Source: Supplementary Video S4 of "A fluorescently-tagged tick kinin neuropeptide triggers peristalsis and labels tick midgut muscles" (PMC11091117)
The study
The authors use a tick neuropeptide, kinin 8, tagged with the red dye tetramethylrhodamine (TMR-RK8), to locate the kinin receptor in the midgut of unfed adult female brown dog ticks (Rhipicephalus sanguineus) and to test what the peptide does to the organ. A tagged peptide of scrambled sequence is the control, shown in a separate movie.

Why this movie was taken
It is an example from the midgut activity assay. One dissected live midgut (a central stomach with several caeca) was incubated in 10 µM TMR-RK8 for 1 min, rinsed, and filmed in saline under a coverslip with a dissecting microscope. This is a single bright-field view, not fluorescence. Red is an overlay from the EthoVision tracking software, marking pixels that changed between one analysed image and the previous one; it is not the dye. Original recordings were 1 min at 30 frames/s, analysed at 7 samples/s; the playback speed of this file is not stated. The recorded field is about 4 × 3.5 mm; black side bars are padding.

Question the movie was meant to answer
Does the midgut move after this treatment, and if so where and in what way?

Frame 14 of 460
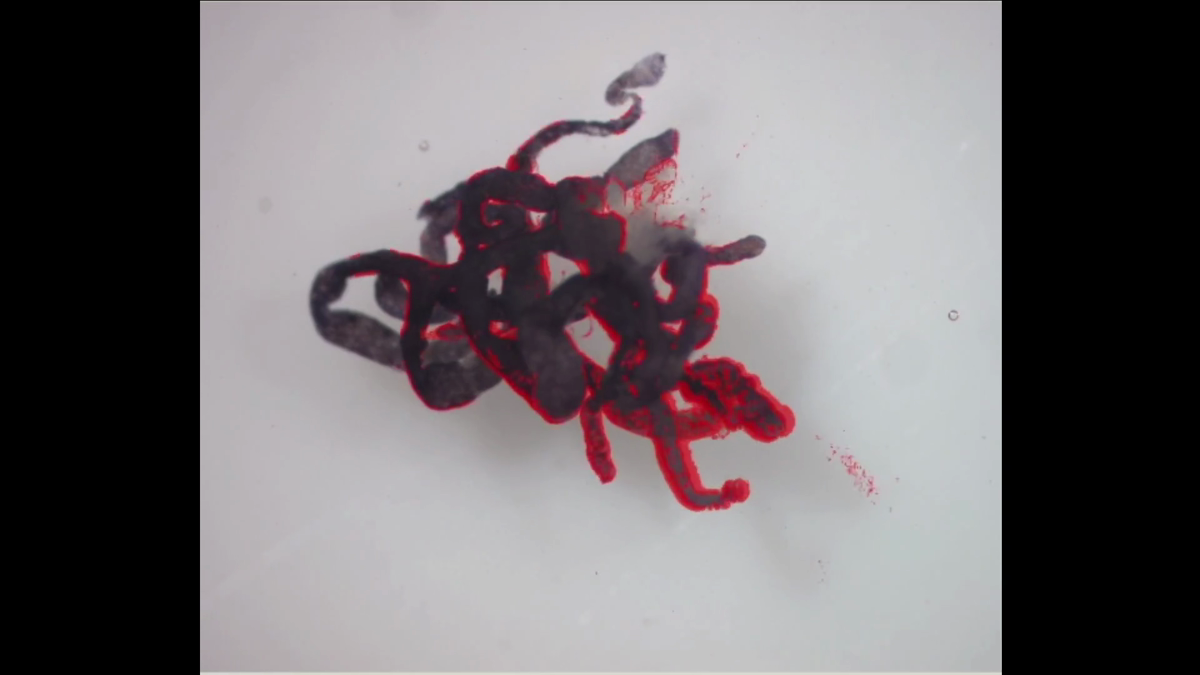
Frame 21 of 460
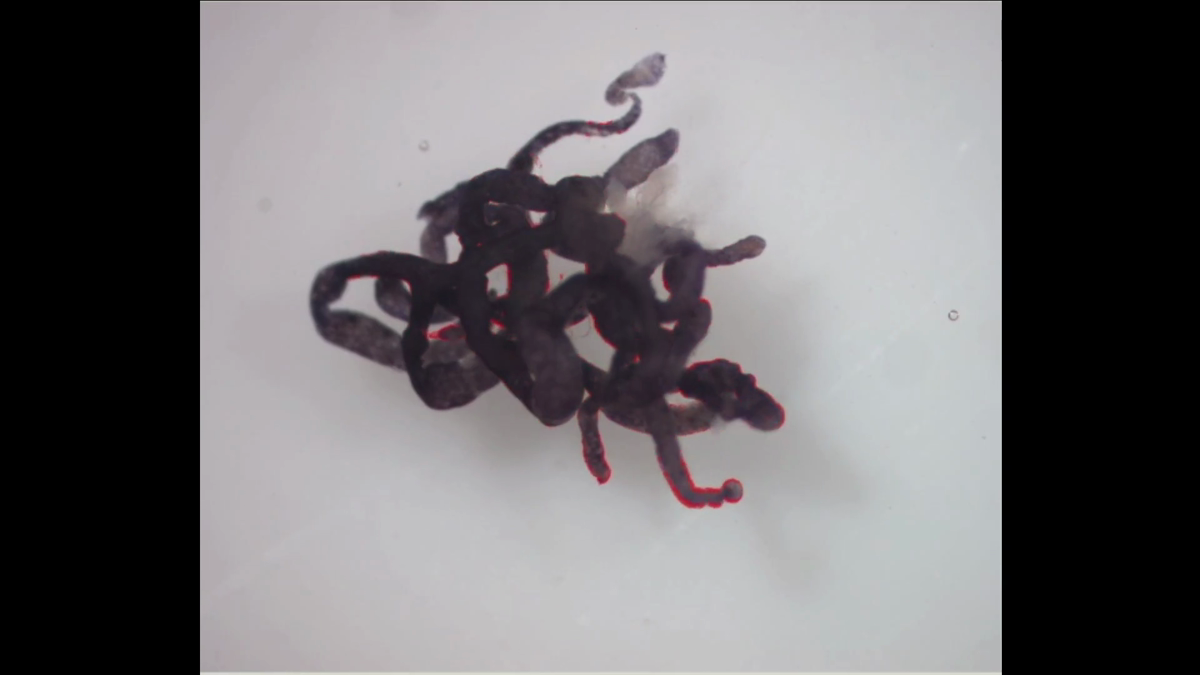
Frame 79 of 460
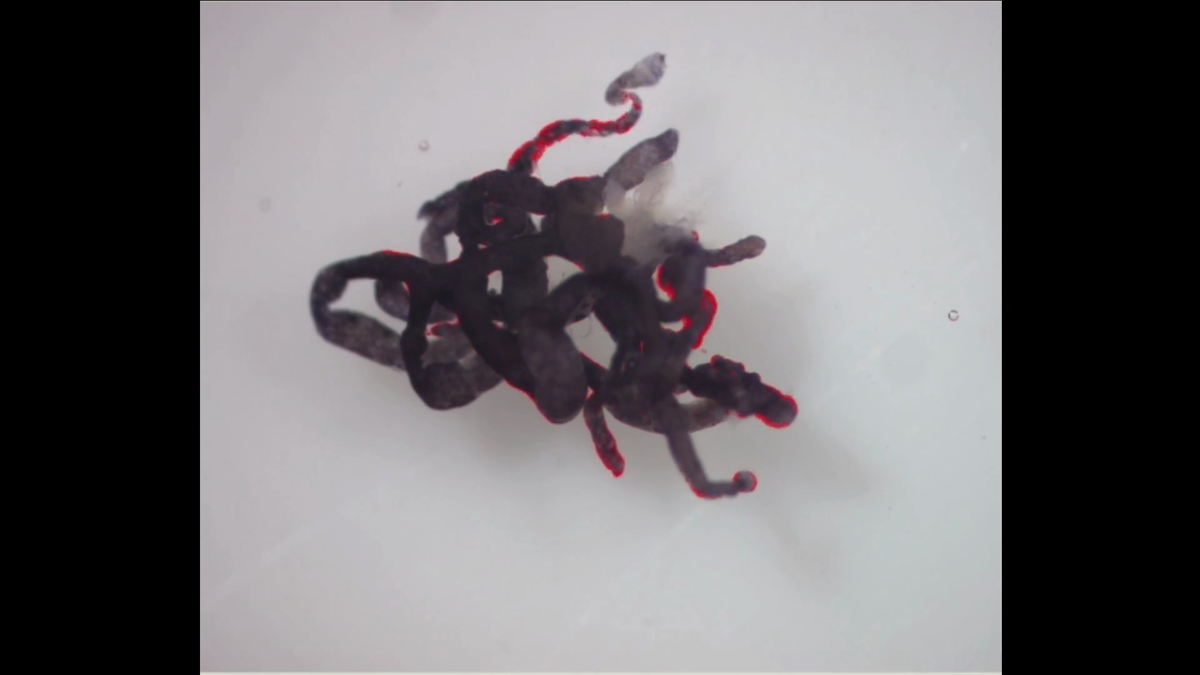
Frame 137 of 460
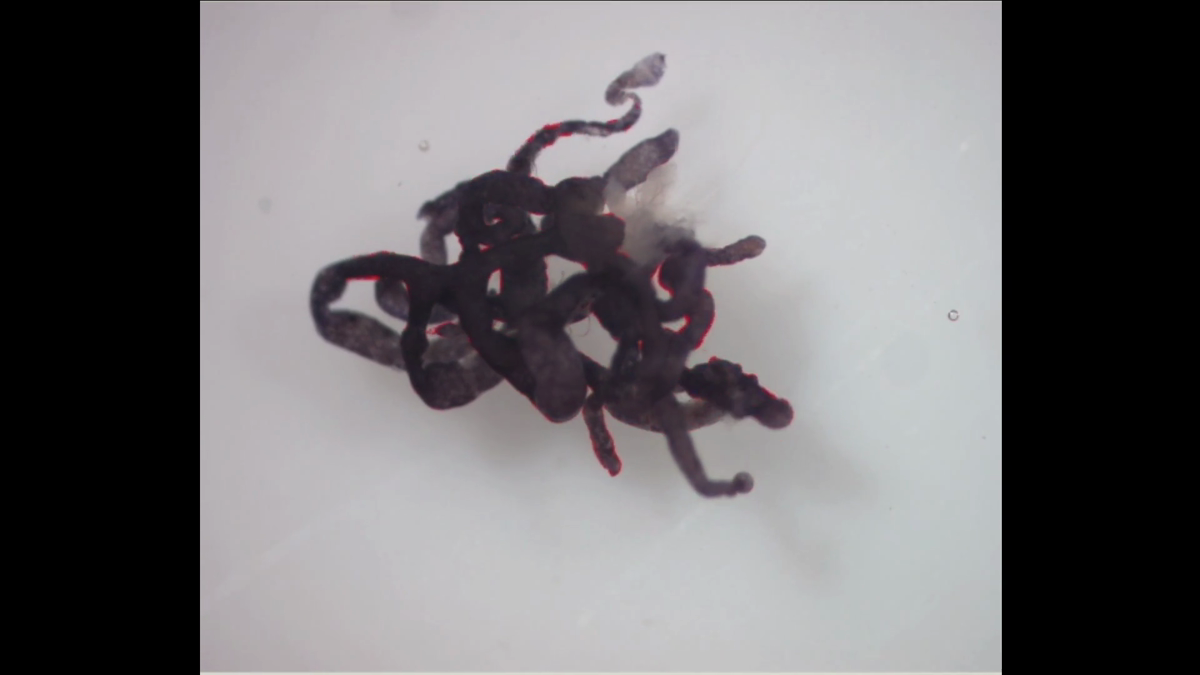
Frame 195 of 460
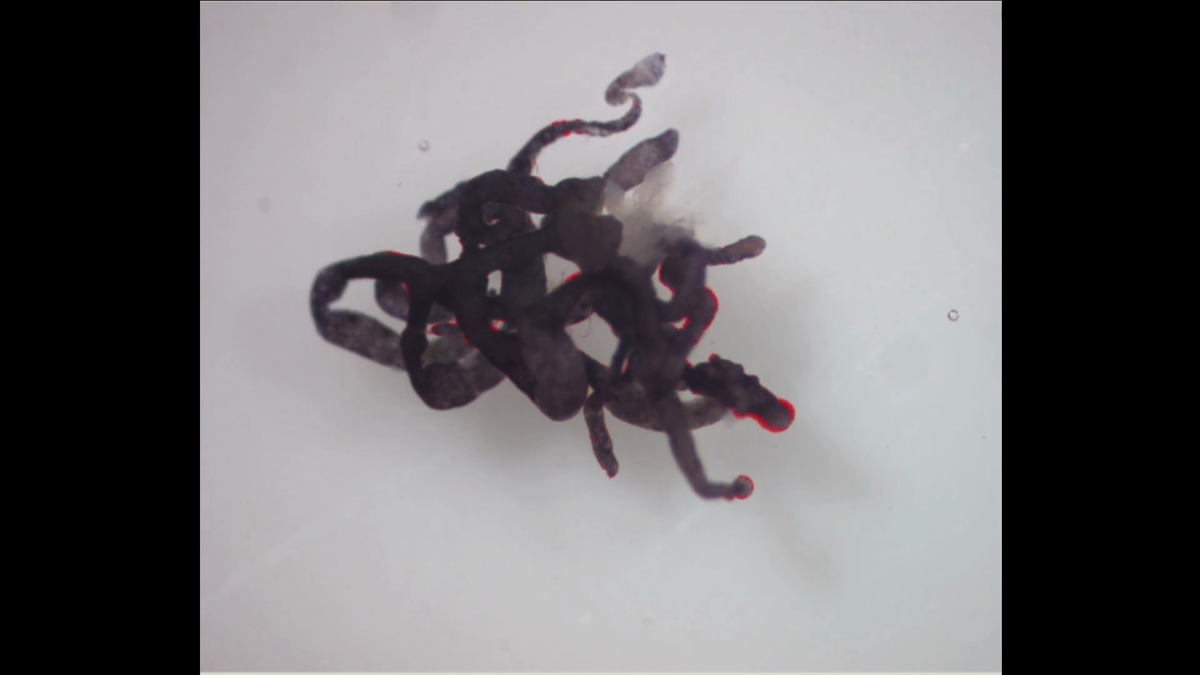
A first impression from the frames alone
One caecum keeps a regular beat: repeated shorten-thicken-swing strokes about every 28 frames without obvious fatigue. The knobbly caecum shortens, thickens and swings toward the hooked caecum, then lengthens and narrows, about 16 times (near frames 14, 43, 76, 104, 130, 163, 192, 220, 251, 280, about 308, 336, 362, 388, 417 and 441). Length and width change together, so this looks like muscle shortening and recoil rather than passive tilting. Neighbours do not share this regularity. Inference: a local myogenic pacemaker in this caecum, started or sped up by the peptide and outlasting a rinse. With no pre-peptide view, the beat could also be spontaneous or caused by dissection injury.

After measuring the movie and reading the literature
Gut pouch and upper gut both beat regularly
In one isolated tick midgut filmed after kinin treatment, one side pouch swung 16 times about every four seconds, and a separate upper part of the same gut also made 16 movements at a similar average pace; whether kinin caused the beat, and whether the two are linked, is untested.

First, what could not be tested or went against the claim. There is one kinin-treated gut, no view before peptide, and no time-matched control: the supplement says the scrambled-peptide gut was filmed after 10 minutes of exposure and this one after 1 minute. So this movie cannot show that kinin started or sped the beat, or that it is myogenic.

The beat itself is there. With overlay pixels ignored, the knobbly caecum tip swings towards the hooked caecum 16 times in 457 usable frames, close to the frames listed, with a mean interval of 28.5 frames and a coefficient of variation of 0.11. None of 1000 noise series was as regular, though spectral concentration was marginal (p=0.04). At fourfold playback and an assumed 30 frames per second, that is about 3.8 seconds. Fourteen of 16 strokes tilt more than two degrees, with no run-down. Evenness is imperfect: intervals run from 22 to 33 frames, and the dominant period shifts from 29 to 26 frames between halves.

The stroke is mainly a swing. Mid-width rises in 11 of 16 strokes, but only 2 to 5 of 16 are both shorter and wider, depending on how the base is defined. Active shortening of this caecum is not supported, and being swung from its base is a serious alternative.

The claim that neighbours lack the regularity is wrong for one region. The upper-centre also moves 16 times, at a mean of 29.1 frames, more regularly (0.077). Mapped without choosing regions, 23 of 66 moving tiles peak near this period, in the upper-centre, the caecum and the bulge between them; tail, finger, hook and left loop do not.

Similar average tempo is not proof of one clock. The lag is six frames for five cycles, then wanders to +15 and ends at -3; interval correlation is 0.02, shuffled intervals do as well (p=0.38), and second-half periods differ. The early locking was noticed afterwards.

In the scrambled-peptide gut no tile of 117 exceeds a ratio of 3.3, against 25 of 92 here; a planted sway of one-twentieth of a pixel was found. That is one unmatched gut, and two of ten scrambled guts in Figure 5A match the quietest kinin guts.

The source paper already reports lateral rhythmic movements or pulses of the caeca in this movie, without rate or regions. Rhythmic gut contraction is known in tick pharynx-esophagus and insects. What is added is a measured tempo in two regions of one gut. The next test is to track both regions in all ten raw recordings, with views before peptide.

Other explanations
1. Passive swinging of this caecum by contraction elsewhere, about 35%, compatible with the muscle rhythm as the ultimate source. For: mostly a swing, no consistent shortening, and the bulge/base tiles share the period. Against: lag drifts +15 to -3, tempo parts in the second half, movement is larger than in the upper-centre, width rises in 11 of 16 strokes.
2. Pacemaker private to this caecum, as the reader proposed, about 15%. For: its phase and second-half period depart from the upper-centre. Against: a regular beat of similar period exists elsewhere. Two similar local oscillators would also fit.
3. Overlay, drift or frame-timing artefact, under 3%: overlay pixels masked, speck still, other regions in the same frames lack the period.
4. Spontaneous or dissection-induced beat rather than kinin-induced: not excluded. No pre-peptide view; two of ten scrambled-peptide guts reach about 0.3%, level with the least active kinin guts. Background contraction is known in tick pharynx-esophagus and insect gut.

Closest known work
Nearest: PMC11091117 (source, opened): same movie, already reports lateral rhythmic movements or pulses of the caeca. Left as new: beat interval and regularity in one caecum and one other region of one gut. PMC8887807 (opened at passages): R. sanguineus pharynx-esophagus contracts about 50/min in background and about 100/min with pyrokinin; different organ, peptide and rate. PMC2933646 (opened at passages): Drosophila larval midgut junction, about 10.7 contractions/min, reduced without DH31 cells; different animal and control. PMC3390896 (opened at passages): spontaneous Rhodnius hindgut contractions of variable strength and frequency. PMC12790644 (opened at passages): later tick kinin paper, cites the source for peristalsis; no midgut rhythm in passages returned. No beat period for tick midgut caeca appeared in 7 searches of titles and abstracts; unlicensed literature was not searchable.

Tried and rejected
Segmentation under the red overlay: overlay hides edges, so masked registration was used. A 14 px search window saturated for the caecum and was widened to 24. Phase locking knobbly caecum to upper-centre: PLV 0.55, p=0.49; bulge to upper-centre (0.72, p=0.03) and hook to caecum (0.62, p=0.013) do not survive the number of pairs tested. Interval permutation for locking: p=0.38. Consistent shortening: not found by two base definitions. Speeding-up of the caecum: not significant (p=0.19). Limits: overlay gaps were interpolated, blurring the fastest part of strokes; AR(1) noise is one null among several; the upper-centre region was noticed after tracking ten regions, though tile mapping then found it without choosing regions.

